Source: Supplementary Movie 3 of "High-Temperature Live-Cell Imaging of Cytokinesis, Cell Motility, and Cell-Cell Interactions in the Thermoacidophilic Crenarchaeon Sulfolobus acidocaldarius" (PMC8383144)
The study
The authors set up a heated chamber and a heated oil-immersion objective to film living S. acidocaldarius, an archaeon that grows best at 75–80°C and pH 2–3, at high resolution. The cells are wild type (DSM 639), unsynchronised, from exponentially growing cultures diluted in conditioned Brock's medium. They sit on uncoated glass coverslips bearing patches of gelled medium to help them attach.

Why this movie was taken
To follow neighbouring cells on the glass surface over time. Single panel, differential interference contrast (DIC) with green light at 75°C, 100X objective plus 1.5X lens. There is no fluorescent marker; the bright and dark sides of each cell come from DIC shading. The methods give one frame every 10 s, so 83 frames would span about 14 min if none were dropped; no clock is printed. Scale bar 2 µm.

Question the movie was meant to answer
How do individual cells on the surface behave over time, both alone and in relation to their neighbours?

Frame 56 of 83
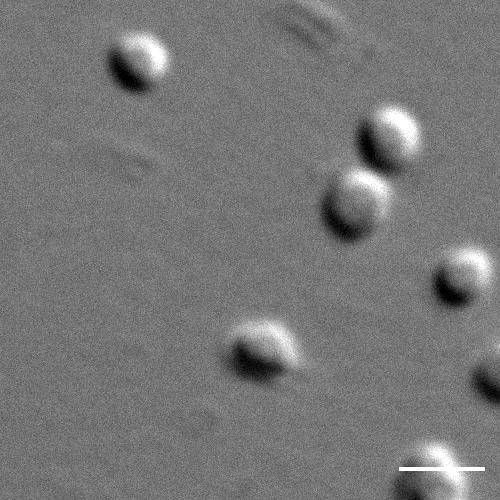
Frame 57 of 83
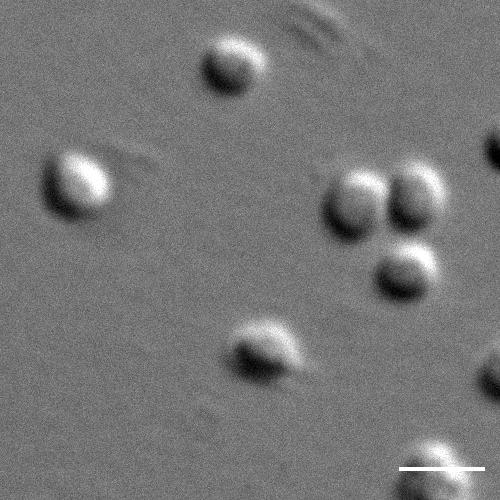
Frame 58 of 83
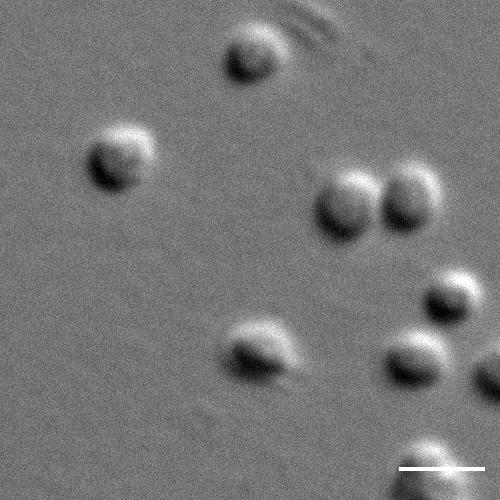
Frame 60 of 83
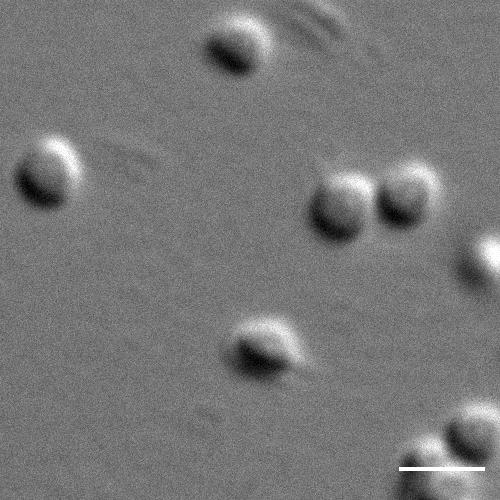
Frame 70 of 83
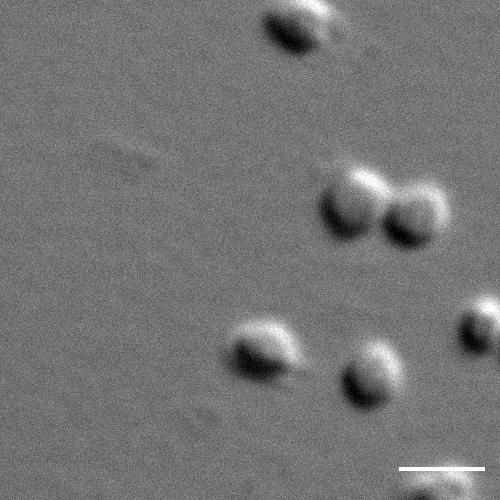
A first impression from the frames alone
A neighbour stays against one half of a probable divider, moves with it, and both leave together. Seen: a larger round cell arrives at the clefted scale-bar cell around frames 59-60 and stays against the smaller upper lobe through about frame 68, far longer than the usual 10-20 s contact. Between frames 66 and 68 the visitor and lobe both shift by roughly 0.4-0.5 µm in a broadly similar direction while touching. By frame 70 both are gone from the site and the lower body remains. Inference: the visitor may be bonded to one half and its motion may load the neck, so that a neighbour helps the final separation. Established: ESCRT-III constriction is the normal division mechanism here, and mechanical pulling aids late separation in some eukaryotic cells. The simpler reading is that the lobe was already free and the two drifted off together, or left independently within one 10 s gap.

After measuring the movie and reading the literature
Neighbour touches a splitting cell as halves part
A passing archaeal cell touched, left and touched again one half of what looks like a dividing cell before that half came away, but the cleft was there before the visitor touched it, the final parting falls between two frames, and nothing shows that the visitor helped.

The question is whether a neighbour bonded to one half of a dividing Sulfolobus cell and helped pull it free. The tests that would settle cause, parting times with and without contact, pilus mutants and a membrane dye, cannot be run here. What can be measured, in one event, goes mostly against the idea.

The body under the scale bar is single until about frame 55 and has a cleft by 59, before the visitor touches it at 60. The touch therefore did not start the split. Shoulder to parting takes about two minutes, ordinary by the paper's 116 ± 19 s. Division is inferred from shape, since the frame edge cuts the body. Other cells had touched or come close at frames 19-20, 29, 36 and perhaps 48, without a split at that contact.

The visitor is not a fixed partner. At 67 it stands clear of the lobe and is back at 68. While it moves 0.88 and 0.50 µm in the steps before, the lobe moves 0.08 and 0.02 µm relative to a tethered cell. One earlier step, 63 to 64, looked joint in the ellipse fits, but a fit-free match shows mostly drift: 0.05 µm relative motion. The only clear lobe shift, 0.33 µm, comes at 67 to 68, as the visitor returns. The first reader's net shifts, 0.43 and 0.53 µm, are right but rest on that one step. The correlation is 0.35 (p = 0.11), and 0.06 without it.

Parting falls between 68 and 69. Afterwards a visitor-sized cell is at upper left and a small cell at right; if they are the same two cells, they went apart. Contact of about 80 s is normal for the 114 ± 105 s the paper reports, citing this movie. A last-step nudge remains possible, as the paper shows pushing.

None of 5 other movies shows a visitor leaving with a daughter. Cells are near at parting in Movies 1 and 2, but in Movie 1 the visitor sat on the daughter that stayed, for many frames before parting. The main movie's frames 4 to 5 do show a body and visitor travelling together, but it is not a proven division.

Helper cells are known in Entamoeba, 14 of 40 divisions, and pilus-driven contacts in Sulfolobus. The nearest paper is the source itself, and nothing new is left: a routine contact beside a probable, routine division.

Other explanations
1. A nudge, not a bond, moved an already distinct lobe at 67-68 (about 15%). For: visitor moves 0.92 µm left and the lobe 0.33 µm up-left in the same interval; Figure 3A,B describes cells pushing neighbours. Against: one step, with unseen motion in 10 s.
2. The visitor was bonded to the lobe, loaded the neck and aided scission (about 4%). For: the 67-68 coincidence only. Against: contact broken at 67; lobe unmoved (0.08 and 0.02 µm relative) while the visitor moves 0.88 and 0.50 µm at 65-67; visitor and probable lobe apart at 69. The neck is not resolved.
3. Not a division: two adherent cells rearranged (about 6%). For: edge cut-off, an extra cell at the edge, two bright bumps after 69. Against: one smooth outline gradually becomes two.

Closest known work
Nearest: PMC8383144 (opened), the source, with the same kiss-and-run contacts, division time and pushing; what is left over is one unproved coincidence, so nothing is claimed as new. PMC11178785 (opened, passages): Aap pilus retraction drives twitching and cell-cell interactions in S. acidocaldarius; nothing on division in the passages found. PMC7372223 (opened, passages): live ESCRT-III division in S. acidocaldarius, no neighbour role in the passages found. PMC2659751 (opened, passages): Entamoeba helper cells assisted 14 of 40 divisions, by crossing a long bridge, which is not seen here. PMC6562445 (abstract only): midwife mechanism in Dictyostelium. PMC9730121 (abstract only): mechanics of animal abscission. PMC13584746 (opened, passages): S. acidocaldarius review, only pili and contact retrieved.

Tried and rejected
Contact occupancy by annulus activity gave 259/386 and 241/241 frames because it picked up the focal cell and drift; discarded, so there is no proper base rate. A dark-flank scan with inspection of the pictures gives only a rough list of visits to the scale-bar cell. Streak drift failed when cells crossed it. DIC integration was for display. Ellipse fits of the lobe changed shape between 63 and 64 and exaggerated its motion; a check corrected this. Lower-body fits hit bounds. Eight steps give the permutation test little power. Positive control: the same fit shows joint motion in frames 4 to 5.

